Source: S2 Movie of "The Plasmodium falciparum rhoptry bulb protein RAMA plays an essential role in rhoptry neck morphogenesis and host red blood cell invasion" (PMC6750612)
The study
The authors conditionally disrupt the gene for RAMA, a GPI-anchored protein of the rhoptries (secretory organelles at the apical end of the merozoite), in blood-stage Plasmodium falciparum, and test what the protein does. In the RAMAloxP line, rapamycin activates DiCre recombinase, which excises part of the gene; DMSO is the mock treatment.

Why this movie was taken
It shows the rapamycin-treated, RAMA-deficient parasites (clone 9C10); S1 Movie is the mock-treated counterpart. Schizonts purified from the culture in the cycle of treatment were mixed with fresh uninfected human red blood cells (RBCs), and naturally released merozoites were filmed with neighbouring RBCs. Single panel, time-lapse DIC microscopy, greyscale, no fluorescent marker. The methods give acquisition every 150 ms, but the file may hold fewer frames. The printed clock runs from 0:00:00 to 0:08:00, read here as h:mm:ss (8 min); the paper does not state the format. Scale bar 5 µm.

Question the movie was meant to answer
How do merozoites lacking RAMA behave around RBCs, and what, if anything, happens to the RBCs they meet?

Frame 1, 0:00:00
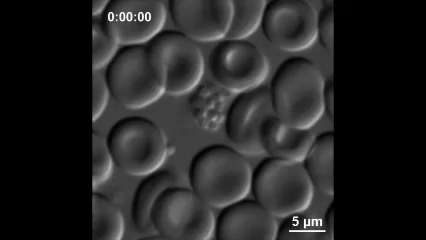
The system is a *Plasmodium falciparum* schizont about to seed, or just seeding, the next generation among uninfected human red cells. The schizont is the granular, lobed body at the centre, about 6 µm across. Its lumps are probably packed daughter merozoites with residual haemozoin, and it lacks the smooth relief of neighbouring cells because the parasite has consumed much of the haemoglobin and filled its host.

In normal infections, proteases open the vacuole and host membrane, and merozoites scatter within seconds. Each one attaches to a red cell, often deforming it strongly, then reorients its apex. Rhoptry and microneme proteins then mediate tight binding and a moving junction that draws the parasite inside. The red cell often shrivels into a spiky echinocyte shortly afterwards, then recovers. These parasites should lack RAMA, so the film asks which of these steps survive when a rhoptry component is missing.

At present the merozoites remain clustered, so dispersal has not visibly happened, though one frame cannot say whether the membranes are still sealed. The surrounding red cells are smooth discs or cups, with no echinocytes, giving a clean baseline. A roughly 1 µm projection on one red cell could be a stray merozoite or debris.

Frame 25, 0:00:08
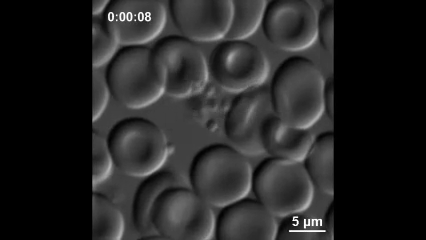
The schizont has broken up, and its merozoites are now free and touching red cells, so loss of RAMA has not blocked egress here. Separate rounded bodies about 1 µm across can be told apart within the first second or so. They then loosen into a string, still partly clumped at 8 s, with one lying alone below the rest. This speed fits a host membrane already open, or opening, at the start. Scattering probably comes from released tension in the torn membrane, since merozoites barely swim. A dark, blurred mass beside the string from about 4 s is probably the residual body with its haemozoin, out of focus.

Several merozoites have reached the rim of the red cell just above them. From about 7 s that cell shifts slightly toward them, its central dimple bends and its rim loses its smooth curve where they sit. This looks like early adhesion and mild deformation, probably driven by surface contacts and the parasite's actomyosin motor, although jostling could contribute. No merozoite has visibly entered, and no red cell has turned spiky.

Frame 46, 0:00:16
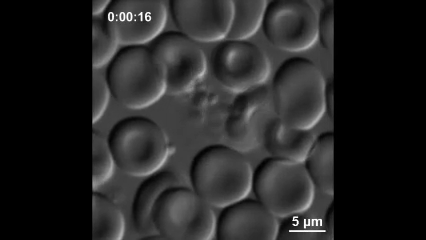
The RAMA-deficient merozoites are now visibly bending the red cells they touch, so early contact and deformation appear to survive loss of the protein. On the red cell above the cluster, merozoites sit at or over the rim. A crease crosses its dimple at about 10–11 s and relaxes by 14 s, but by 16 s the rim beneath the parasites is flattened and pushed in.

A second red cell, on the other side of the cluster, is smooth until about 11 s. By 14 s its near edge is notched, and by 16 s it is deeply pinched with a bent dimple. The lone merozoite shifts to this cell by 14 s and can then no longer be picked out; it may have attached or left focus, so this is not evidence of entry.

In wild-type parasites, such deformation depends on adhesins gripping the surface and the actomyosin motor pulling on them. The local, changing dents fit that better than drift, since distant cells barely change. No entry or echinocytosis is visible yet.

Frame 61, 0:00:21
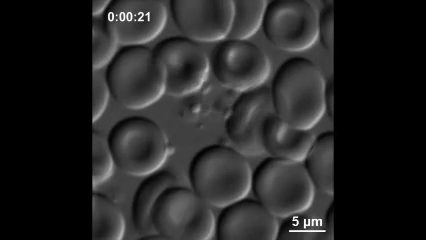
The red cells are springing back while the RAMA-deficient merozoites continue to spread among them, so the deformation is dynamic and reversible. The cell above the cluster regains a mostly rounded rim by 19–20 s, with small bodies still along its edge. The deeply pinched cell opens out more gradually; by 21 s it is broader, with a shallower fold and a small notch where a merozoite appears to sit. Its spectrin skeleton probably recoils elastically as the parasites pull less, let go or shift position.

A clump persists below the upper cell until about 19 s, then loosens into separate bodies, several of them near the second cell by 20 s. A darker, blurred mass stays with what is left of the clump and is probably the haemozoin-containing residual body.

In wild-type parasites, deformation also eases before entry, so this relaxation cannot tell a pre-invasion pause from failed attachment. I see no entry or echinocytosis.

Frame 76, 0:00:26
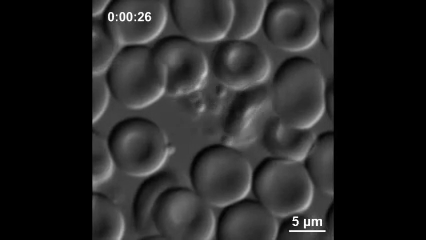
The RAMA-deficient merozoites are deforming the red cells again, so the recoil at 19–21 s was a lull between bouts rather than the end of the interaction. On the second red cell, the bulging edge facing the parasites flattens from about 23 s. By 26 s that edge is a long, steep slope beside a deeper, wider fold, and the cell's lower end has drawn in. A body of merozoite size appears at that lower corner by 23 s and stays there, which suggests attachment. The cell above the cluster is pulled into a blunt corner at 22–23 s, rounds up by 25 s, then looks uneven again where small bodies line its rim.

Probably adhesins repeatedly grip and release while the actomyosin motor pulls, though tilting of the second cell could exaggerate its fold. Other merozoites shift or leave focus, so a vanished one has not necessarily entered. I see no entry or echinocytosis.

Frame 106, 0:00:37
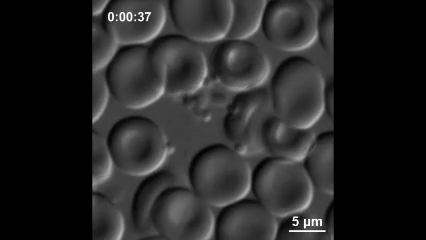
The RAMA-deficient merozoites keep working on the second red cell and now draw in a third, so deformation is spreading among the cells around the release site. The second cell changes shape repeatedly: its steep slope bows outward by 29–30 s, straightens at 32 s in another strong pull, then bows again. By 37 s its near edge is indented where small, merozoite-sized bodies have gathered. The cupped cell takes on a tapered outline from about 27 s, and at 30–32 s its rim is drawn into a small corner toward a merozoite at its lower edge. The cell above the cluster is dented on its side facing the cupped cell at 30–32 s, then becomes smooth, again pointing to elastic recoil once the parasites pull less.

The merozoite at the second cell's lower corner travels with that corner as the cell shifts, which strengthens the case for attachment. The bond therefore survives repeated reshaping, probably through surface adhesins, but co-movement cannot show whether a tight junction has formed.

Other merozoites remain free in the gap, regrouping and changing focus. Thin material between the two upper cells may be torn host membrane or defocused parasites. I still see no entry or echinocytosis; adhesion and pulling persist without visible progress toward invasion.

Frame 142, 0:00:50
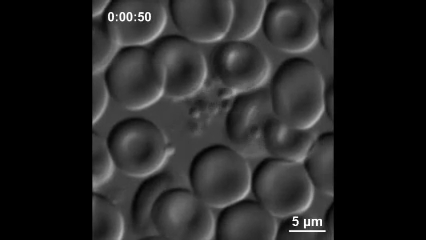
The second red cell is relaxing again while the RAMA-deficient merozoites around it shift position, so their hold looks changeable rather than committed. The small bodies indenting its near edge at 37 s sit just outside it by 40 s, and that edge then smooths into an even curve. By 50 s the cell is more oval, with a fainter fold and its lower end drawn up, probably because its spectrin skeleton recoils as pulling weakens.

The merozoite at its lower corner does not stay put: it moves along the lower edge from about 42 s, lies beyond it at 48 s and is near the gap with the neighbouring cell by 50 s. My case for stable attachment is therefore weaker; sliding, rolling or release and recapture would all fit, and a tight junction seems less likely.

Other merozoites jostle in the gap, probably largely by Brownian motion, with some beside the second cell's upper edge. There is still no visible entry or echinocytosis.

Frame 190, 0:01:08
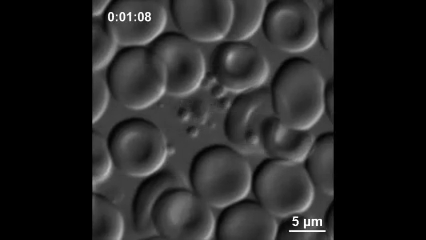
The RAMA-deficient merozoites have entered a quieter phase in which they linger beside red cells without bending them strongly. The second red cell keeps a smooth outer curve and a narrow fold throughout, so the vigorous pulling seen before about 40 s has not resumed. The merozoite at its lower end wanders by about a micrometre but stays over or against that cell from 54 to 68 s. My last note leaned too far toward release: a loose, mobile attachment now fits better, although trapping between the two cells could also hold it there.

Two or three merozoites hold a short row from about 56 s in the gap between the three upper cells, against the cupped cell's lower edge, and barely dent it. Adhesins probably still bind weakly while motor-driven pulling has waned. Others remain free in the open space, regrouping and changing focus.

In wild-type infections, entry often follows deformation within tens of seconds. I see no entry or echinocytosis, but one minute is still too short to declare failure.

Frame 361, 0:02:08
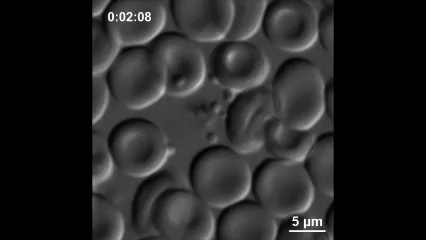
The RAMA-deficient merozoites bend red cells again, but only in brief bouts, so the quiet phase was a pause and not the end of their pulling. A merozoite comes over the rim of the partly overlapped cell at about 1:15 and lies over its face until about 1:24. At 1:22, and again at 1:29–1:31, that cell's dimple sharpens and its outline draws away from its neighbour. On the second cell, the travelling merozoite is beside the fold by about 1:20 and stays on its far side until 1:45. At 1:25–1:27 that cell's fold almost vanishes, then re-forms within about two seconds. Distant cells keep their shape, which fits local pulling better than flow, although tilting could contribute.

Strong deformation is the kind that tends to precede entry in normal invasions (PMC4344246), yet here both cells recover and stay smooth. The merozoite on the second cell then fades, which could be defocus and is not evidence of entry.

By 2:03 another slides over the lower rim of the partly overlapped cell, and by 2:08 it lies over the dimple, on or under the cell, since the rim stays round. The second cell's fold briefly doubles. Others in the gap regroup and wander, probably by Brownian motion. No red cell has become spiky, and I see no clear entry.

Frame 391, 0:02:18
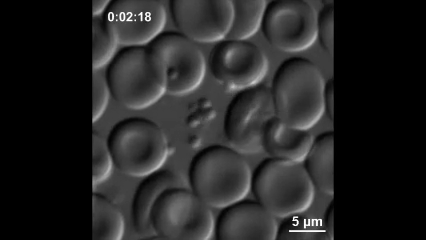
The RAMA-deficient merozoites are moving between surfaces rather than locking onto one, so these contacts still look reversible. The body over the partly overlapped red cell's dimple becomes a sharper sphere and moves about 1.5–2 µm toward the cell's overlap with its neighbour. The cell does not buckle or lose its round rim. This fits a merozoite sliding or rolling over the membrane, or drifting above or below it, better than one held by a tight junction.

Another merozoite leaves the cupped cell's edge, passes close to the partly overlapped cell by 2:10, then joins a second one where the cupped and second cells meet at 2:13–2:15. By 2:18 small bodies sit against the cupped cell's lower rim, with little deformation. The rest gather into a loose cluster in the open space, probably by Brownian motion and perhaps weak mutual sticking.

I see no renewed strong deformation, entry or echinocytosis.

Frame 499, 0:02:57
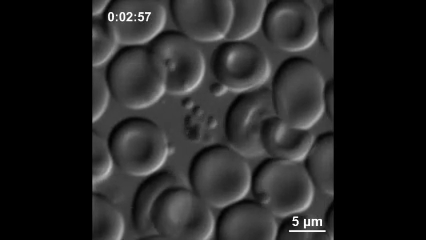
One RAMA-deficient merozoite now keeps a stable foothold, while the others still exchange contacts. From about 2:32 a rounded body sits against the lower edge of the cupped red cell and remains there through 2:57, although its neighbours wander. This fits persistent surface adhesion, but it stays outside a smooth rim, without wrapping or inward progress. Steady attachment alone cannot show that a tight junction has formed.

On the partly overlapped cell, a merozoite leaves the dimple for the lower rim by 2:32. One is back over the dimple at 2:51 and nearer the overlap at 2:57, possibly the same parasite, which suggests rolling or drifting rather than anchorage. Another reaches a red cell farther from the release site at about 2:44, lies over it by 2:51 and is near its rim at 2:57, so the parasites still disperse and find new hosts.

None of these contacts brings back the early strong bending; motor-driven pulling has probably weakened. I see no entry or echinocytosis almost three minutes after release.

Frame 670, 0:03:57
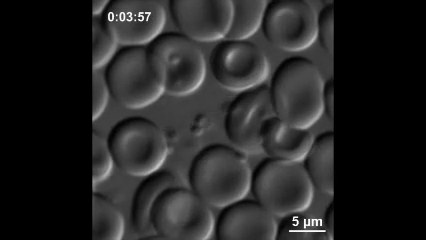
The RAMA-deficient merozoites still mostly bind and let go, but two have now come to rest on one red cell. The parasite on the cupped red cell's lower edge holds until about 3:17. It then slips toward the second cell by 3:28, stands off the rim by 3:47 and is no longer clear there at 3:57. My "stable foothold" was therefore reversible adhesion, without evidence of a tight junction.

On the partly overlapped cell, the body near the overlap settles beside the dimple and stays almost fixed from about 3:25. A second merozoite comes over the lower rim at about 3:08 and is also still by 3:18, then grows faint. Free merozoites jiggle constantly, so this stillness suggests attachment to the upper or lower surface, or trapping beneath the cell. An internalised parasite could look similar, but I saw no entry step, and the cell stays smooth.

Five separate merozoites in the gap at 3:06 thin to a small cluster by 3:57, through dispersal and loss of focus. Two bodies cross the face of the round cell below between about 3:41 and 3:55, one ending at its rim at 3:57. Contact therefore continues, but strong bending and echinocytosis remain absent, four minutes after egress.

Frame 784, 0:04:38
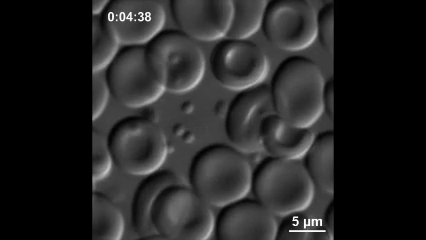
The RAMA-deficient merozoites mostly touch red cells briefly and come away, but some now come to rest, so the contacts are of two kinds. One merozoite touches the partly overlapped cell's lower rim at 4:23, comes off, touches again at the overlap by 4:28, moves along the rim away from the overlap by 4:32 and is clear by 4:35. The cell barely deforms. Another, beside the near-side cell's rim from about 4:00, leaves by 4:31; the small projection next to it was there before egress and is not a released parasite. The round cell below has a smooth rim by 4:04.

Three contacts are steadier. From about 4:02 a small body lodges in the crevice at the second cell's lower end. At about 4:19 a merozoite-sized body appears over the near-side cell's dimple and by 4:30 stops at its upper edge. The body beside the partly overlapped cell's dimple has been fixed for over a minute. None of these hosts crenates.

Echinocytosis has been linked to rhoptry release after Rh5 binds basigin, and still occurs when only the later tight junction is blocked (PMC4344246). These parasites therefore probably stall before or around rhoptry release. Merozoites lose infectivity within minutes, so their chances are probably falling.

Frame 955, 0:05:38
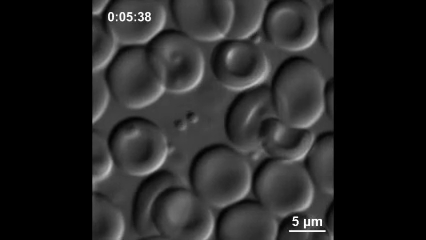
The RAMA-deficient merozoites are now mostly adrift, and the few that stay with red cells neither bend them nor visibly enter. One touches or nearly touches the partly overlapped cell's lower rim at 4:48, passes the cupped cell and is off both by 4:58. Another pauses beside the cell at the near side of the gap from about 4:42 to 4:58, then rejoins the free parasites by 5:07. In the gap they pair, separate and leave focus, as expected from Brownian motion with only weak stickiness. One reaches the far side of the cupped cell by about 5:31, so dispersal continues.

Three small bodies stay put: one in the crevice at the second cell's lower end (over 90 s), one beside the partly overlapped cell's dimple (over 2 min) and one at the upper edge of the near-side cell's dimple (about a minute). Adhesion or trapping can therefore last without leading to visible invasion, although the depth of the two dimple bodies remains unknown.

A dark, granular body about 2 µm across comes into focus beside the cupped cell at 5:22–5:32. It is probably the residual body, dark with haemozoin, drifting among the parasites.

All hosts remain smooth. Five minutes after egress, recovery of invasion looks unlikely, probably because later apical steps fail and the merozoites are ageing.

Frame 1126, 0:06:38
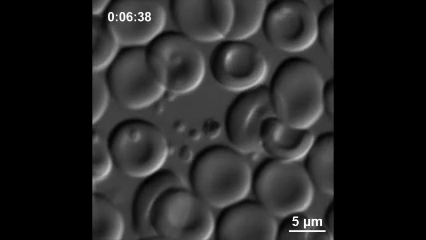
The RAMA-deficient merozoites still make fresh contacts more than six minutes after egress, but the contacts again dissolve without visible invasion. The clearest trial is on the round red cell below the gap: a merozoite-sized body sits at its rim at 5:47, lies over its face by 6:08, is back near the rim at 6:17 and is gone by 6:27, leaving the cell smooth. That path fits rolling or drifting with weak adhesion better than a tight junction. Others reach the lower rims of the two overlapping cells by 6:38, again without bending them.

The dark, granular body, probably the residual body with its haemozoin, comes back into focus by about 5:54 and drifts to the edge of the second cell by 6:07. It then moves off again, so it too makes passing contacts.

The bodies over the dimples of the partly overlapped and near-side cells persist, the latter now resolving as a small sphere after more than two minutes in place. Their depth is unknown, but neither host has become spiky, so they are not evidence of entry.

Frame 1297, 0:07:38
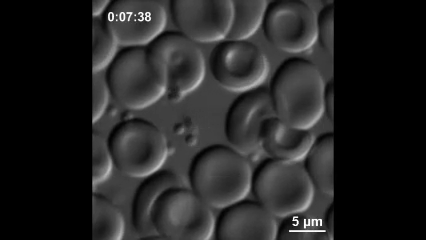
The RAMA-deficient merozoites remain outside their hosts, and one ambiguous case is now resolved. The small sphere over the near-side cell's dimple slides toward its edge by 6:48 and is gone by 6:58, leaving the cell smooth. It was therefore lying on or against the surface, not internalised. This weakens the case that the similar body over the partly overlapped cell's dimple is inside, although that one has stayed for over four minutes.

The merozoites at the overlapping cells' lower rims let go and move into the narrow space beside the near-side cell, where two linger without bending it. The probable residual body drifts to the partly overlapped cell's rim by 7:18 and remains there. Parasite remnants can evidently settle against a red cell too, so lingering contact alone is not a sign of invasion.

With no echinocytosis or visible entry after seven and a half minutes, the likely failure lies between early deformation and tight-junction formation, though only the mock-treated movie can tie this to RAMA.

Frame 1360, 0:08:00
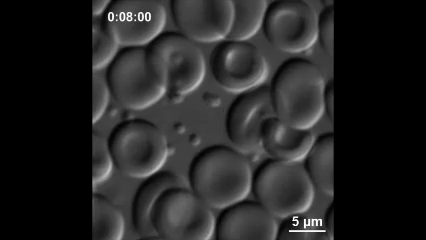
The RAMA-deficient merozoites end the film still outside the red cells, with contacts that pass or persist but do not visibly progress. One small body, or a close pair, touches or nearly touches the partly overlapped cell's lower rim at 7:45. It is about 2 µm away by 7:50 and resembles a pair in open space by 8:00. Brownian motion can explain that speed, so no motility is needed. Two other free merozoites barely move and bend nothing.

The longest-lasting contacts also remain unchanged: the body in the crevice at the second cell's lower end, nearly four minutes old, and the one beside the partly overlapped cell's dimple, over four and a half. Both hold their place to about 0.1 µm, so they are bound or trapped, not drifting. The dimple body's depth is still unresolved.

Across eight minutes, egress, adhesion and early deformation occurred, but I saw no clear entry or echinocytosis. The block probably precedes a stable apical junction, perhaps because RAMA loss impairs the delivery or function of rhoptry proteins needed there. One release cannot prove that; the mock-treated movie is the needed comparison.

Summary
A *P. falciparum* schizont releases merozoites that must grip a red cell, deform it, reorient, discharge rhoptries and microneme proteins, and enter through a tight junction. Here the RAMA-deficient schizont was still clustered at 0:00, broke up within seconds, and its merozoites loosened into separate bodies by about 0:20. From about 0:07 to 0:40 they strongly bent two neighbouring red cells in repeated bouts, and a third, cupped cell more mildly. Short bouts returned on the first two cells at about 1:22–1:31. The cells recoiled each time, probably through their spectrin skeletons, while adhesins and the actomyosin motor probably supplied grip and pull. Afterwards, most merozoites touched, shifted along or over red cells and came away, with little bending. The contact on the cupped cell lasted from 2:32 to about 3:17, then failed. A few bodies came to rest, one beside a dimple from 3:25 and one in a crevice between cells from about 4:02, and were still there at 8:00.

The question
RAMA-deficient merozoites here egressed, contacted red cells and deformed them, but their contacts were mostly reversible and no entry was visible. The red cells they met bent and recovered, and none became a spiky echinocyte. Frames at 0:16, 0:26 and 1:26 show deformation; 2:08 shows recovery; 4:38 and 8:00 show free merozoites among smooth cells. In the mock-treated movie, merozoites also deform red cells, but at least four initially smooth cells become spiky between about 3:10 and 5:10. Deformation is therefore shared, and the host's later response is what is missing.

In other work, red cells still turn spiky when only the AMA1–RON2 tight junction is blocked, but not when invasion is stopped at the Rh5–basigin step, although deformation stays normal (PMC4344246). The failure here therefore probably lies after deformation and before or at rhoptry release onto the host.

The movie answers partly. The behaviour is clear for one release and one control, but two bodies over one cell have unresolved depth and defocused parasites were lost. More releases are needed to tie the failure to RAMA.

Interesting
First, strong deformation came in bouts, returned briefly at about 1:22–1:31, and did not reach that strength again although contacts continued. Merozoites may exhaust adhesins or motor activity, or drift away from productive positions. I am confident of the timing, but not of the cause. Calcium imaging, and offering fresh red cells to merozoites of different ages, could separate these explanations.

Second, a body beside one dimple held its place to about 0.1 µm from 3:25 to 8:00 while growing fainter, and a second merozoite came to rest on the same cell at 3:18. This could be firm adhesion, trapping beneath the cell or, less likely, an unseen entry. A similar body on the near-side cell, at rest from about 4:30, slid off by 6:58, so stillness does not prove entry. My confidence is low. Confocal stacks with labelled red-cell and merozoite membranes would locate such bodies. Heparin would be a poor test, since heparin-treated merozoites also keep long contacts without deforming the cell (PMC4344246).

Third, a dark body, probably the residual body, settled at a red-cell rim from about 7:12 and apparently remained at 8:00. Prolonged contact may therefore need no invasion machinery. I am moderately sure of the contact, less so of its identity, although the mock-treated movie shows a similar dark remnant. Polarised light would confirm haemozoin, and optical tweezers could compare its detachment force with that of merozoites.

